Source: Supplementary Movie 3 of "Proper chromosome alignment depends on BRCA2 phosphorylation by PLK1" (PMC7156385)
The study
The authors ask what phosphorylation of the tumour suppressor BRCA2 by the kinase PLK1 does in mitosis. They use human DLD1 colorectal adenocarcinoma cells lacking functional BRCA2, stably expressing EGFP-MBP-tagged full-length BRCA2, either wild type or with the breast cancer variants S206C or T207A, which affect a PLK1 phosphorylation site.

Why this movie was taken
It is one of three representative videos (wild type, S206C, T207A). By listing order this one should be T207A; the frames carry no genotype label. Cells were synchronised by double thymidine block, released for 4 h, then filmed every 5 min with a 40x oil objective. It is a single panel of transmitted light (the methods say phase contrast), in grey, with no fluorescent marker shown. The printed clock appears to be hours:minutes, from -00:05 to 01:20 over 18 frames; in the matching figure, zero is nuclear envelope breakdown. Scale bar 10 µm.

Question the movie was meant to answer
How does a cell with this BRCA2 variant go through mitosis, and how long does it take?

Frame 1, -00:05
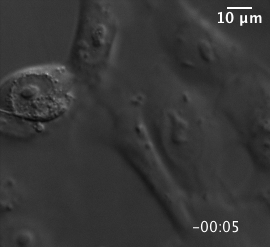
A human colorectal cancer cell is about to enter mitosis, its nucleus still closed. The envelope is visible as a scalloped rim edged with cytoplasmic granules, and it encloses smooth nucleoplasm and one large nucleolus. The cell body is thick and domed beside flat, spread neighbours with their own nucleoli, which suggests that mitotic rounding has begun. I can't resolve condensed chromosomes, so late G2 or prophase fits best.

Normally, CDK1-cyclin B then drives nucleolar disassembly and envelope breakdown. Spindle microtubules capture the kinetochores and bring the chromosomes to the metaphase plate. Unattached kinetochores keep the spindle checkpoint active, with BUBR1 among its components, and so hold off anaphase. PLK1 supports several of these steps, including stable attachment, partly through BUBR1 and the phosphatase PP2A-B56.

BRCA2 is best known for loading RAD51 during DNA repair, but it is also a PLK1 substrate. Phosphorylated T207 can serve as a docking site for PLK1's polo-box domain. If this is the T207A cell, as the listing order suggests, that site is lost. The test is whether chromosomes then align and separate on time. With no labels, alignment and duration must be read from cell shape and chromosome texture, and one cell can only illustrate the answer.

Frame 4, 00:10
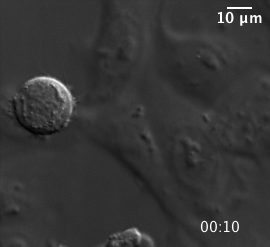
The cell has entered mitosis and is now probably in prometaphase. Its nucleolus shrinks and fades by 00:00 and is gone by 00:05, as expected when CDK1-cyclin B shuts down rRNA transcription and nucleolar proteins disperse. The smooth nucleoplasm gives way to coarse, ropy texture, probably condensed chromosomes, with no plate yet. Parts of the granular rim outlast the clock's zero; these could be envelope remnants or organelles still lying around the former nucleus, so the rim alone does not date breakdown precisely.

At the same time the cell draws in its spread margins and becomes a sphere about 24 µm across, leaving fine spikes at its sides that look like retraction fibres. In other cells, rounding combines adhesion disassembly, RhoA-driven cortical actomyosin tension and osmotic pressure, making room for the spindle.

Nucleolar loss and rounding take 10 to 15 minutes, so entry shows no obvious fault. Chromosome gathering already differs from the wild-type movie, where an edge-on plate about 15 µm long stands out by 00:05. That cell's nuclear outline is already lost at -00:05, however, so its clock may start slightly later in mitosis, and the gap so far should not be read as a delay.

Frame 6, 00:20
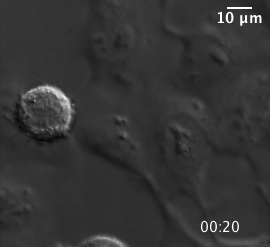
The cell is still in prometaphase, and its chromosomes are probably being gathered by the growing spindle. At 00:15 the ropy texture becomes spoke-like, radiating from a point off-centre. This could be a chromosome rosette, as seen in other human cells when arms point outward around the early spindle, but unlabelled chromosomes make that tentative. By 00:20 the spokes have given way to a smoother centre with faint streaks, and granules crowd the periphery. Spindle microtubules and their associated membranes probably exclude larger organelles from that zone. I can't make out a metaphase plate; one could also be hidden if it lies tilted or face-on.

The curved remnants of the nuclear rim largely disappear by 00:20, consistent with completed envelope clearance. The cell's outline narrows to about 22 µm, probably as rounding continues, while long retraction fibres keep it tethered to the substrate.

Twenty minutes without anaphase is normal for this line, in which breakdown to anaphase averaged 28 ± 7 minutes in another study (PMC10509460), and the wild-type movie's cell is also still single at this time. What differs is that the wild-type cell has already shown a clear plate from 00:05 to 00:15.

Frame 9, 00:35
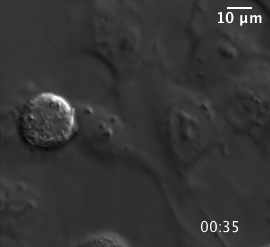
The cell remains before anaphase, still aligning its chromosomes or possibly just reaching metaphase. The smooth central zone persists at 00:25, with granules still kept to the periphery. By 00:30 short, worm-like strands gather off-centre, and at 00:35 a few fine oblique streaks about 5 µm long lie near the middle. The strands are probably chromosomes moving through the focal plane. The streaks could be chromosome arms or part of a plate seen edge-on, but they are shorter than the 15 µm plate of the wild-type movie, and spindle fibres would also fit.

The cell stays round at about 22 µm, with no elongation, furrow or separating masses, so cortical tension is probably being maintained by sustained CDK1 activity. The spindle checkpoint may still be sensing unattached kinetochores, or may only just have been satisfied.

The cell now lags its wild-type counterpart, which is already two daughters by 00:25. It is still within the spread reported for DLD1 cells, 28 ± 7 minutes to anaphase (PMC10509460), so one cell against one cell does not yet prove a delay.

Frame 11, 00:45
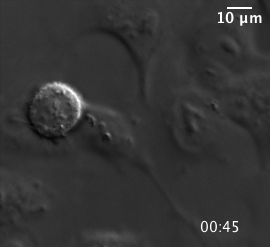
The cell is still before anaphase, with its chromosomes probably gathering toward a plate that is not yet compact. At 00:40 coarse, winding strands lie in a loose oblique row about 11 µm long across the centre, and by 00:45 clumps form an irregular band there, with others beside it. This could be a ragged plate seen nearly edge-on. The relief shading of these optics favours bands at this angle, and a shift in focus could change which chromosomes are visible, so I can't call any of them misaligned.

The cell stays round at 21 to 23 µm, with no separating masses or furrow. APC/C is therefore probably still restrained by the checkpoint, keeping cyclin B and securin from being destroyed.

If this is T207A, reduced PLK1 docking could leave less BUBR1-bound PP2A-B56 to counter Aurora B, making kinetochore attachments turn over and alignment slow. Removing PLK1's docking site on BUBR1 itself does lower kinetochore B56 (PMC10577578); whether losing the BRCA2 site does the same cannot be seen here. Forty-five minutes is now long for this line, in which 28 ± 7 minutes is typical (PMC10509460), and about twice the wild-type movie's 20 to 25 minutes.

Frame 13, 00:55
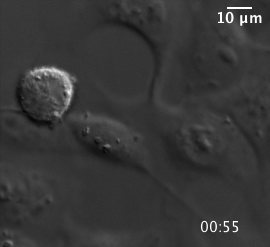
The cell now seems to have gathered its chromosomes into a more coherent arrangement, probably a metaphase plate, and may be close to anaphase. The loose clumps of 00:45 give way at 00:50 to a thicker oblique band about 12 µm long with smoother cytoplasm on both sides, as expected for a plate seen nearly edge-on between two half-spindles. By 00:55 a smooth wedge lies on one side of a streaky region, likely a half-spindle excluding organelles. The plate's edges are no longer distinct. The spindle may have tilted or the focus shifted, but the wild-type plate also blurs in the last frame before that cell divides, so early anaphase is possible too. I can't judge whether every chromosome is aligned.

The cell stays about 22 µm across, with no paired masses or furrow. Small protrusions on its margin are probably blebs or retracting attachments. It shifts away from its elongated neighbour but stays linked to it by a fine fibre, and a faint concave margin, probably the free edge of a thin, spread neighbour, runs toward it.

A coherent band implies that most kinetochores are now attached, so the checkpoint may be satisfied or nearly so. Slow alignment remains plausible, though its link to lost PLK1 docking is untested here.

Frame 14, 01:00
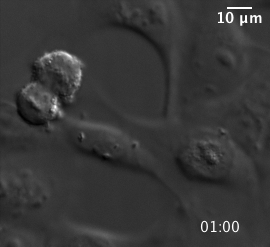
The cell has passed through anaphase and is already cleaving in two, so the spindle checkpoint has been satisfied. One sphere at 00:55 becomes two joined lobes at 01:00, roughly 20 and 17 µm across, with a deep furrow between them. The smaller lobe holds an oblique bar about 8 µm long and the larger a fainter, roughly parallel band some 15 µm away, probably the separated chromosome sets.

APC/C-Cdc20 normally destroys securin and cyclin B, freeing separase to cut cohesin. The midzone, with PLK1 and Ect2, then activates RhoA to contract the equatorial ring. Margin blebs fit strong cortical contraction.

Separation and a deep furrow within one five-minute interval mean that anaphase began very near 00:55, perhaps just before it, and that the checkpoint was off by then or shortly after. The wild-type movie's cell also goes from one body to two within a single interval, but at 00:20 to 00:25, so the difference lies before anaphase rather than in the speed of division itself. Bridges or lagging chromosomes can't be excluded here, and the unequal lobes may reflect tilt.

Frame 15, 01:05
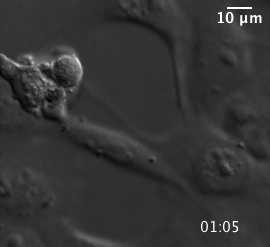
The dividing cell's cortex has become unstable late in furrowing, so that its two-lobed shape is strongly distorted for the moment. By 01:05 the lobe nearer the frame edge has become angular, with a tapered arm running out of view, while a smooth sphere about 12 µm across sits beside it. Rounded bodies of roughly 7 to 8 µm between the lobes and the elongated neighbour are probably large blebs, where pressure pushes membrane off a weakened cortex. In other dividing cells a furrow raises internal pressure, an imbalance between the halves can destabilise it, and small polar blebs relieve the difference (PMC8065111). These bodies are larger than ordinary polar blebs.

The sphere is much smaller than the 20 µm lobe before it, so it may be only part of a daughter, with the rest out of focus behind it, or itself a giant bleb; I can't assign the two daughters with confidence. The arm could also be early respreading as CDK1 activity falls, or a tether under tension; a single frame cannot tell these apart.

I can't make out re-formed nuclei, a midbody or a chromatin bridge, so neither completed cytokinesis nor clean segregation is established. Neighbours also shift by several micrometres, making this a large change for five minutes.

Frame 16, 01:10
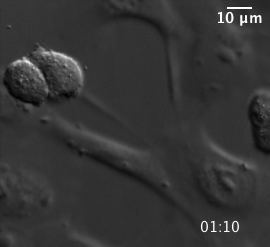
The cell has regained two compact, rounded daughters, so cytokinesis is well advanced and the cortex is again pulling both into smooth shapes. The angular lobe, tapered arm and large spherical bodies of 01:05 give way to two domes, roughly 15-18 by 20 µm, pressed along a narrow cleft.

In other dividing cells, blebs relieve pressure as the ring squeezes cytoplasm (PMC8065111), then actin and myosin reassemble beneath the membrane and retract them. That would fit recovery within five minutes, with only small protrusions left. The daughters are now closer in size, so the earlier inequality probably reflected tilt or shifting cytoplasm. The line joining them has swung by roughly 45° since 01:00, so the pair turned while its shape was disturbed.

Surrounding cells are moving too. The thin margin that curved from the dividing cell to its neighbours has become a straight, taut strand from the farther daughter, as if a neighbour's sheet has drawn back while staying attached. Across the field, a neighbour that was flat at 01:00 and thicker at 01:05 now seems to have pulled up into a compact body.

The furrow looks fully ingressed, but a thin intercellular bridge could be hidden, so abscission is not established. I can't make out re-formed nuclei, so segregation quality remains unread.

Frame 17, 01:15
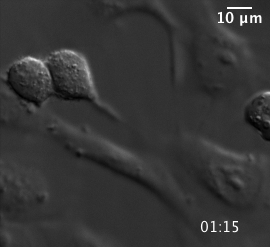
The daughters are beginning to leave their mitotic shape, with the one farther from the frame edge leading. Its smooth dome becomes angular as one corner draws out into a tapered process, sharp for about 15 µm. The process follows the strand already present at 01:10, which grew out of the faint margin that joined the dividing cell to its spread neighbours from 00:55. The daughter is therefore extending along, or being pulled by, an existing link rather than building a protrusion in a new direction. That link may be a neighbour's lamella edge or a cell-cell tether, or a retraction fibre lying along it. In other cells, retraction fibres keep integrin-based adhesions through mitosis and guide respreading over the mother's footprint (PMC7614879), once falling CDK1 activity lets focal adhesions regrow and cortical tension relax.

The other daughter shows only a small pointed corner at its base, beside persistent blebs. Both bodies are still thick and about 17-20 µm across, so spreading is early.

The pair stays in contact along the cleft, which could hide a midbody; abscission is not established. I still can't resolve nuclei beneath the granular cytoplasm, so segregation quality remains unread.

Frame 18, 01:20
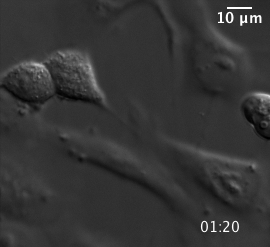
Both daughters are now respreading, in opposite directions along the line that joins them; their centres move from about 15 µm apart at 01:10 to about 19 µm. The leading daughter's corner has broadened into a wide wedge that fills the base of its process, while the sharp process beyond it fades to a faint strand. Cytoplasm may have advanced along the link, or the process may have been drawn back into the wedge or stretched thin, so the direction of flow is not settled. The other daughter loses its rounded outer side and tapers to a point at the frame edge, while its earlier basal corner largely disappears. Regrowing adhesions and falling cortical tension would probably explain both, and opposed traction can later help break the intercellular bridge.

The pair still meets along the cleft, so abscission remains unproven, and no re-formed nuclei or nucleoli are visible.

This cell therefore took about 55-60 minutes from breakdown to anaphase, then furrowed quickly and began respreading about 15-20 minutes later. The wild-type movie's cell needed 20-25 minutes and the S206C cell 45-50. The extra time lies before anaphase, which fits slow alignment, but one cell per genotype cannot tie it to T207A.

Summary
A human cancer cell takes its nucleus apart, rounds up, aligns its chromosomes under checkpoint control, divides and respreads. At -00:05 the nuclear rim and nucleolus were intact. By 00:05 the nucleolus was gone, and by 00:10 the cell was a sphere with coarse, probably condensed chromatin, as expected from CDK1-cyclin B activity and actomyosin tension. From 00:15 to 00:35 it stayed round while strands shifted near its centre, probably chromosomes being captured and moved by spindle microtubules. A loose oblique row at 00:40 and 00:45 became a thicker band suggesting a metaphase plate at 00:50. Around 00:55 the cell entered anaphase and by 01:00 it had furrowed deeply, so APC/C had presumably been released and RhoA had driven the contractile ring. Large blebs and distortion at 01:05 resolved by 01:10 into two compact daughters, turned by roughly 45° from the first furrow. From 01:15 to 01:20 both began respreading, the leading one along a link to its neighbours that was already there. Abscission and re-formed nuclei were not seen.

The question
Largely answered for this one cell. It completed mitosis, taking about 55-60 minutes from envelope breakdown to anaphase onset, within the 5-minute sampling. The companion movies show a wild-type cell with a clear plate at 00:05 and two daughters by 00:25, and an S206C cell divided by 00:50. DLD1 cells in another study took 28 ± 7 minutes (PMC10509460). This cell was therefore about twice as slow, and the extra time came before anaphase, while the split itself took one interval in both this cell and the wild type. The clocks may not start at exactly the same stage, since the wild-type nuclear outline is already gone at -00:05 while parts of this cell's rim last to 00:15. Even dating breakdown as late as 00:20 would leave about 35-40 minutes. Slow gathering fits weakened PLK1 docking on BRCA2, but one cell per genotype cannot establish a typical delay, and the movie cannot show the mechanism. Misaligned, lagging or bridged chromosomes cannot be judged without a DNA marker.

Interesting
First, the cortex distorted strongly at 01:05, with large rounded bodies, then recovered by 01:10. Blebs may have released cytoplasmic pressure during furrowing. The wild-type cell showed nothing comparable at 5-minute sampling. I am moderately sure of the blebbing, but not that it relates to BRCA2. Faster imaging of myosin II and a membrane marker, in wild-type and variant cells, would test both.

Second, the leading daughter spread along a line that was visible from 00:55 as a thin curved margin running to its neighbours, and that became a taut strand at 01:10. An existing attachment may therefore guide or pull daughter polarity. I am fairly sure of the shared path, less whether the strand is a neighbour's edge, a tether or a retraction fibre. Live actin and integrin imaging, with laser cutting of the strand, would test guidance.

Third, a compact, constricted cell lay at the opposite frame edge at 01:10, still rounded at 01:20 with a vacuole-like ring. It was probably the neighbour that lay flat there until 01:00 and thickened at 01:05. It may be detaching, dying or rounding for mitosis; I am unsure which. A chromatin marker, a caspase reporter and a wider field would separate these.

